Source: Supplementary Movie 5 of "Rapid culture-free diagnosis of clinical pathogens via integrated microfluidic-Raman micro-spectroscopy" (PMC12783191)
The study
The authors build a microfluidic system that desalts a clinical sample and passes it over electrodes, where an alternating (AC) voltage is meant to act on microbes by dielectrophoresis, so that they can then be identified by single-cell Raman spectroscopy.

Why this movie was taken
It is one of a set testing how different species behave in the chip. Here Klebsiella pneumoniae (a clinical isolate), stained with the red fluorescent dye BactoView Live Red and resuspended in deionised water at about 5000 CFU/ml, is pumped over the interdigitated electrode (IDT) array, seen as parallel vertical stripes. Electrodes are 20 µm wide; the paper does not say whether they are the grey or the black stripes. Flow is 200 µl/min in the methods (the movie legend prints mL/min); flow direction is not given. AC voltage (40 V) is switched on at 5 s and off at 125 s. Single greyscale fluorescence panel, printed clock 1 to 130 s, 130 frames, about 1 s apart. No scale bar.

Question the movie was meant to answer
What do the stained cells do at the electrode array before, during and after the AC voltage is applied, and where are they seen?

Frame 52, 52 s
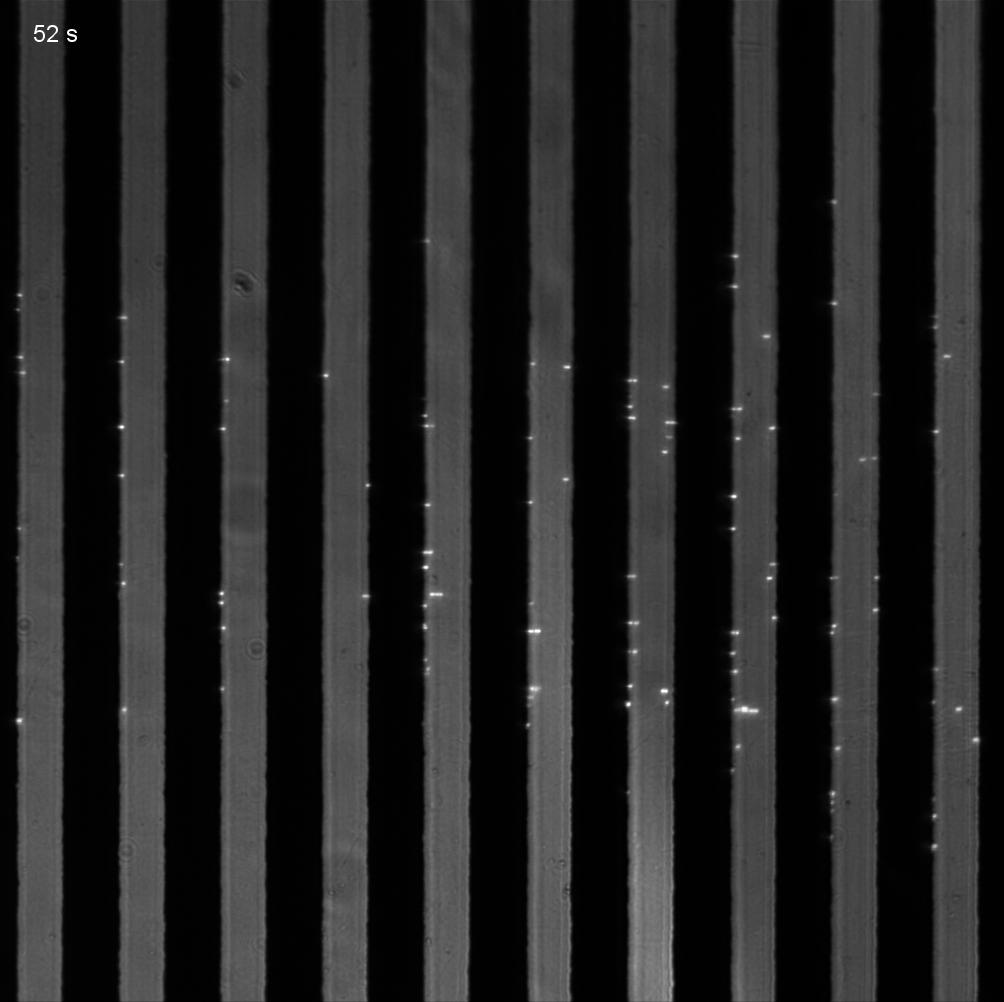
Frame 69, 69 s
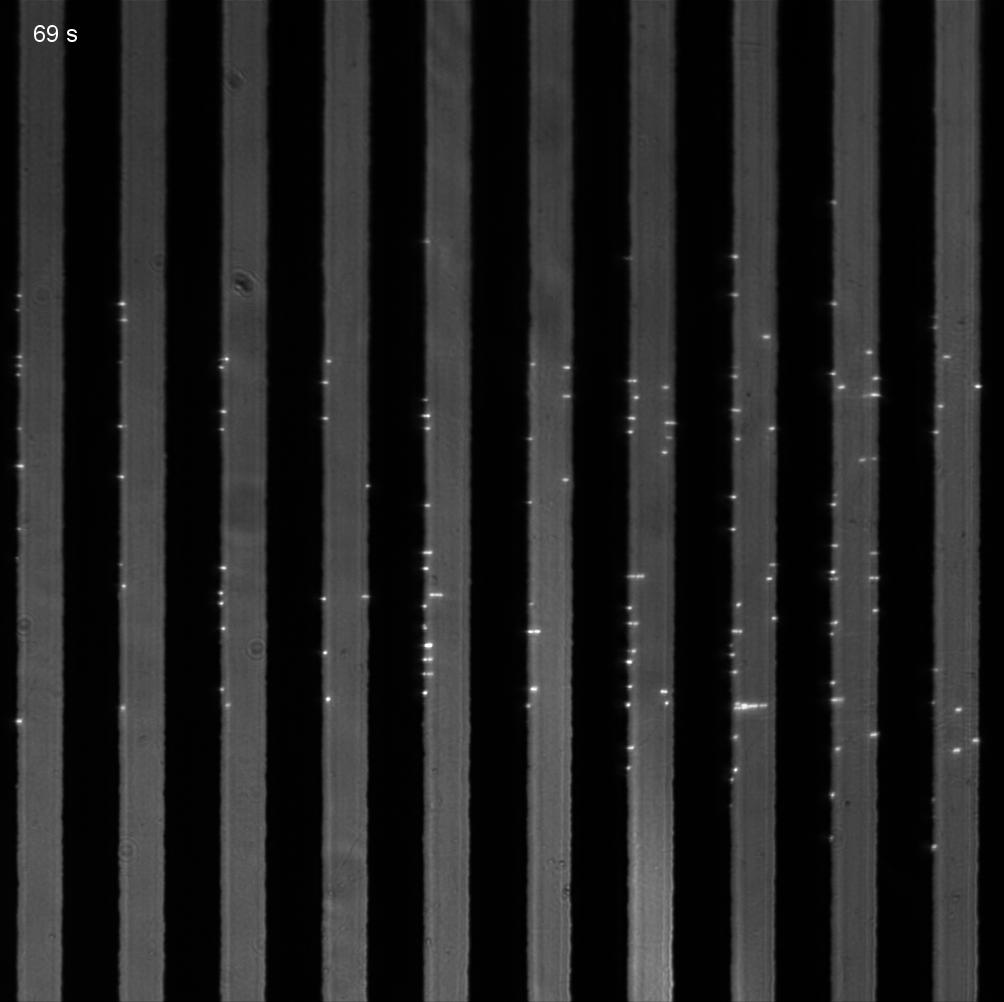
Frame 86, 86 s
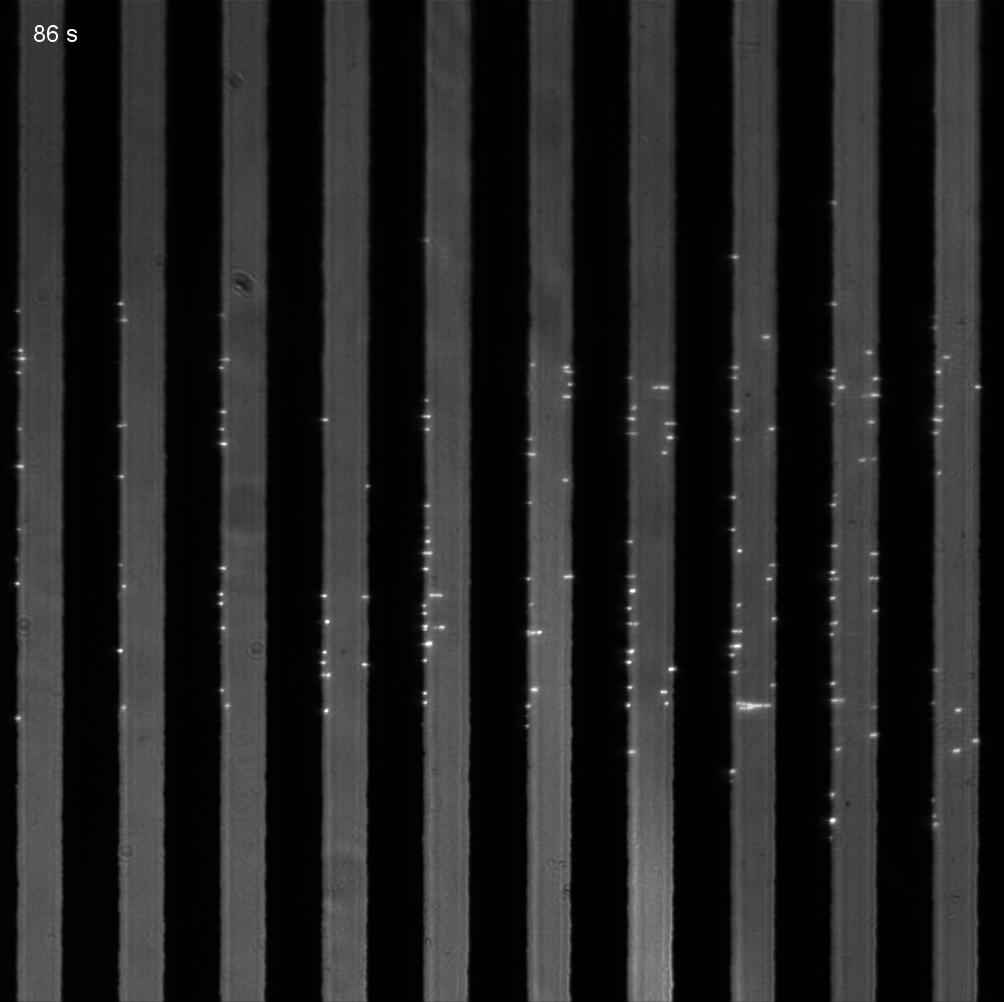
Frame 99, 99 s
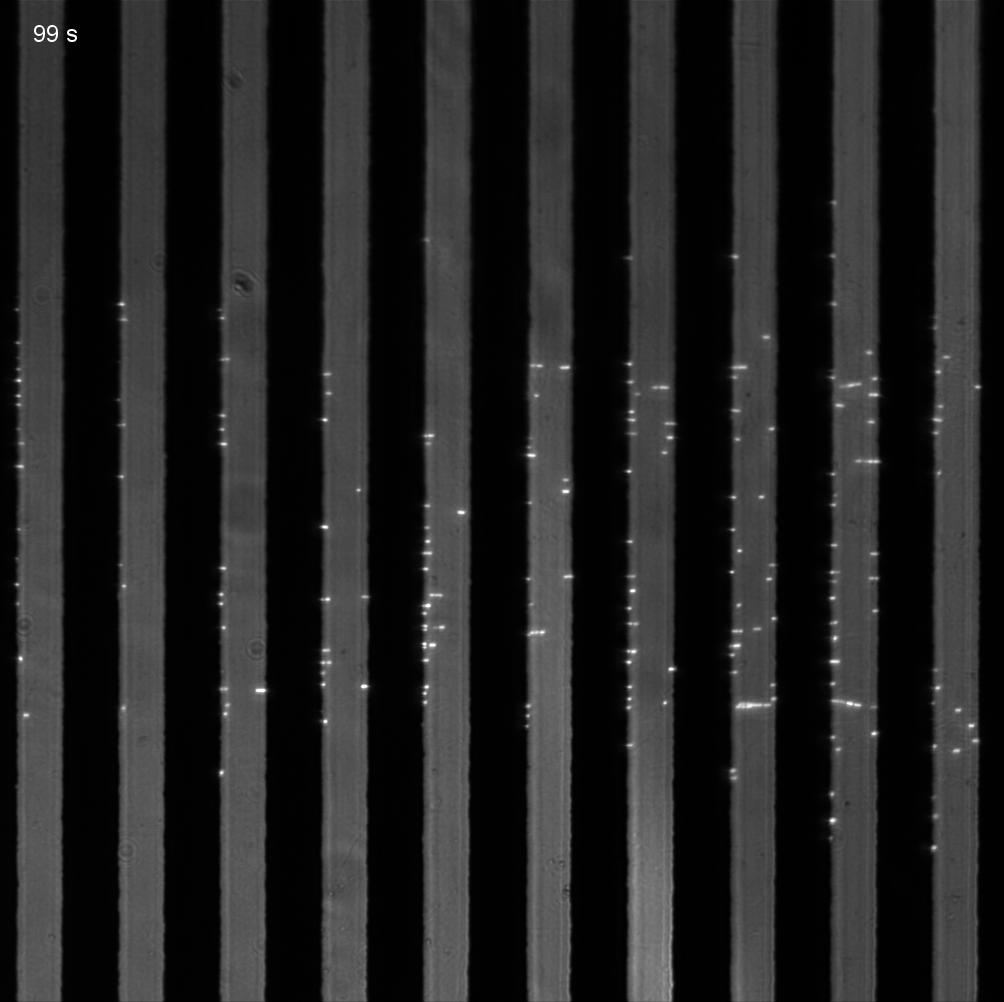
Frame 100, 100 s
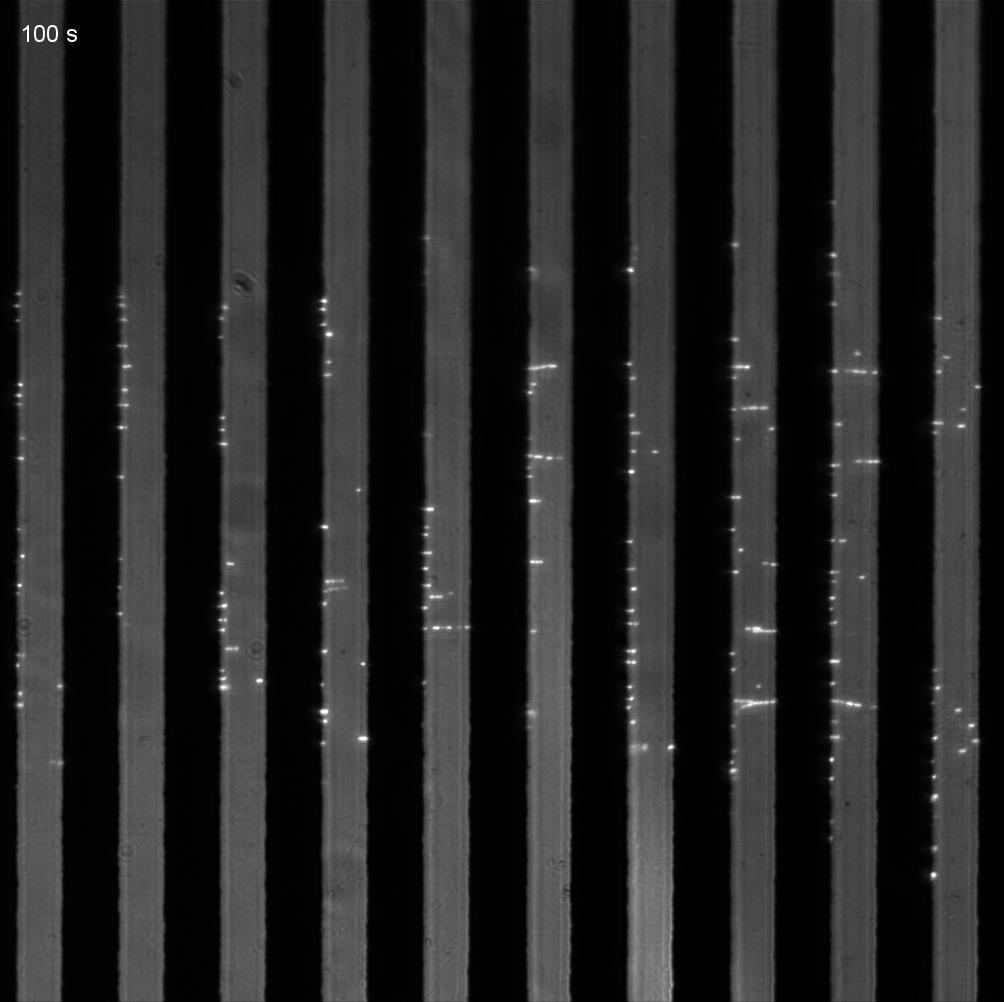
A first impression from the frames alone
Chain orientation suggests the grey stripes are the gaps between electrodes, so the favoured border may be the leading edge of a hidden electrode. Seen: chains lie flat across grey stripes, perpendicular to the borders, and from 100 s some run from border to border; nothing is visible over black. Established: polarised cells chain along field lines. In a coplanar interdigitated array the field runs roughly parallel to the surface across a gap, but mostly vertically above the middle of an electrode. Inference: chains bridging grey fit grey as gap and black as opaque metal, which the background leaves open. If flow runs toward the favoured border as inferred, that border is where cells first meet the next black electrode, so leading-edge capture would explain the bias better than a downstream grey electrode edge. An unknown share of captured cells could then be hidden above metal. This revises the geometry implied in my earlier notes.

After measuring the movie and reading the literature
Grey stripes are gaps; bacteria chain across them
Some of the trapped bacteria line up in short chains across the grey stripes, and the paper's own brightfield picture shows that those grey stripes are the gaps between black metal electrodes, as the chains suggested; which way the water flows, and whether cells are hidden on the metal, remain untested.

Three tests that the full claim needs could not be made: flow direction in this movie, the side it was imaged from, and whether a cell over metal would be visible. What follows is limited accordingly.

Once the voltage is on, Klebsiella pneumoniae cells gather mainly in single file along one border of each grey stripe, and some form chains across the grey. The first reader took the chains as a clue that grey is the gap and black the metal.

The chains are real. They are plain by eye from frame 37 and gone at 127. Long clusters were horizontal in 5 of 5 at frame 98, 12 of 13 at 110 and 16 of 18 at 124, though that measurement smoothed more along the horizontal. With equal smoothing, 3 of 5 at frame 37 and 5 of 6 at frame 60 were horizontal; the steep ones sat on the border, as rows of neighbours would. The added border-to-border chains from 100 s arrive with an abrupt rearrangement between frames 99 and 100 (correlation 0.55), cause unknown.

The border bias is also real: 67 left to 16 right at frame 37 and 106 to 24 at frame 60, before any measured drift. Later counts are inflated by drift and set aside. Chains across grey appear in 3 of 5 other movies, not clearly in E. coli. The bias is clear in K. aerogenes and E. coli movie 2, weak in Candida albicans (8 to 5 at frame 60), and not clear in movie 1.

The paper's figures settle the geometry. Supplementary Fig. S6 brightfield shows black electrodes and bright gaps; Figs 4d and S5b keep that polarity in fluorescence. Chevron insets in Fig. 4a look reversed. The main deduction is therefore right, but already visible in print.

Leading-edge capture is only likely. S5b places the inlet side on the right, which would make the left border of each gap the next electrode's leading edge. Against this, orientation is unstated, and movie 1, apparently mirrored, shows no mirrored bias.

Hidden cells cannot be judged. Nothing was detected over black, but the model traps cells at edges, and SU-8 filling the gaps could glow on its own, so black stripes may simply hold no cells.

Chains parallel to the field are known; the nearest paper opened models them for particles over interdigitated electrodes. No new biology follows. Separately, the K. pneumoniae panels of Fig. S4 at 30-90 s look the same as the K. oxytoca panels, although the movies differ.

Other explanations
1) Grey is the metal (about 2%). For: Fig. 4a chevron insets, bright bars joined to bright rails. Against: S6, S5b and Fig. 4d.
2) Flow, not field, sets chain direction (about 10%). For: same inferred axis. Against: bridging chains stop at grey borders and were gone within about 2 s of power-off, though power-off releases single cells too. Untested.
3) Favoured border is the trailing edge of the upstream electrode (about 30%). True if flow runs left to right; movie 1, if mirrored, leans this way (8:4 with 9 in the middle). No tracer decides it.
4) The bias is an artefact (under 5% for the early frames). Stripe drift plus background subtraction can inflate left-border counts late in the movies and is a real concern for late counts (drift 1-2 px), but the bias is 67:16 and 106:24 before any measured drift and is plain by eye. Oblique viewing past thick nickel is not excluded.
5) Black looks empty because cells are not held there, rather than because they are hidden. For: the field model puts hot spots at electrode edges (Fig. 3b), and the SU-8 in the gaps could glow by itself seen from either side. Against: none measured. Left-border spots are not cut off on the black side (0.68 and 0.64 at 2 px either side), which is weak evidence against loss at the edge, from a late frame with 1 px drift.

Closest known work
PMC12783191 (source, opened): shows which parts are metal, reports edge capture and pictures chains. Left over: chain direction and left/right bias are not discussed.
PMC6187656 (opened at keyword passages), the nearest outside paper: pearl chains of particles over interdigitated electrodes in flow, stable parallel to the field. Differs: polystyrene beads on an insulated chip, tumbling chains, no one-sided capture of microbes.
PMC6175930, PMC13604522 and PMC13077101 (abstracts in search results only, not opened): bacterial or cell trapping at planar electrodes.
What is left as new: at most the size of the one-sided border bias, which is an expected kind of effect. Three searches only.

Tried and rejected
Could not be run: bead tracking for flow direction, imaging from the other side, and drift-corrected recounting of late frames (no calls left).
Rejected on rechecking: late border counts as the headline (main 221:30; K. aerogenes 386:22 with 2 px drift, where 449 detections far exceed the spots visible).
Came out against or neutral: movie 1 gives no mirrored bias (stripe detection also faulty for two stripes); per-stripe counts in the main movie give only a weak flow direction (27, 35, 33, 16, 28, 32, 37, 40, 44, 36; a check, late frame); equal smoothing gives mixed cluster directions; E. coli shows no clear bridging chains.
Cells over black: none in the main movie, but hiding and absence cannot be separated; the 50 detections in E. coli movie 2 fit noise (sd 4.1, threshold 15), and K. aerogenes gave 1.
Reuse of Movie 3 frames in Movie 5: excluded (background correlation 0.0008, under 1% identical pixels).

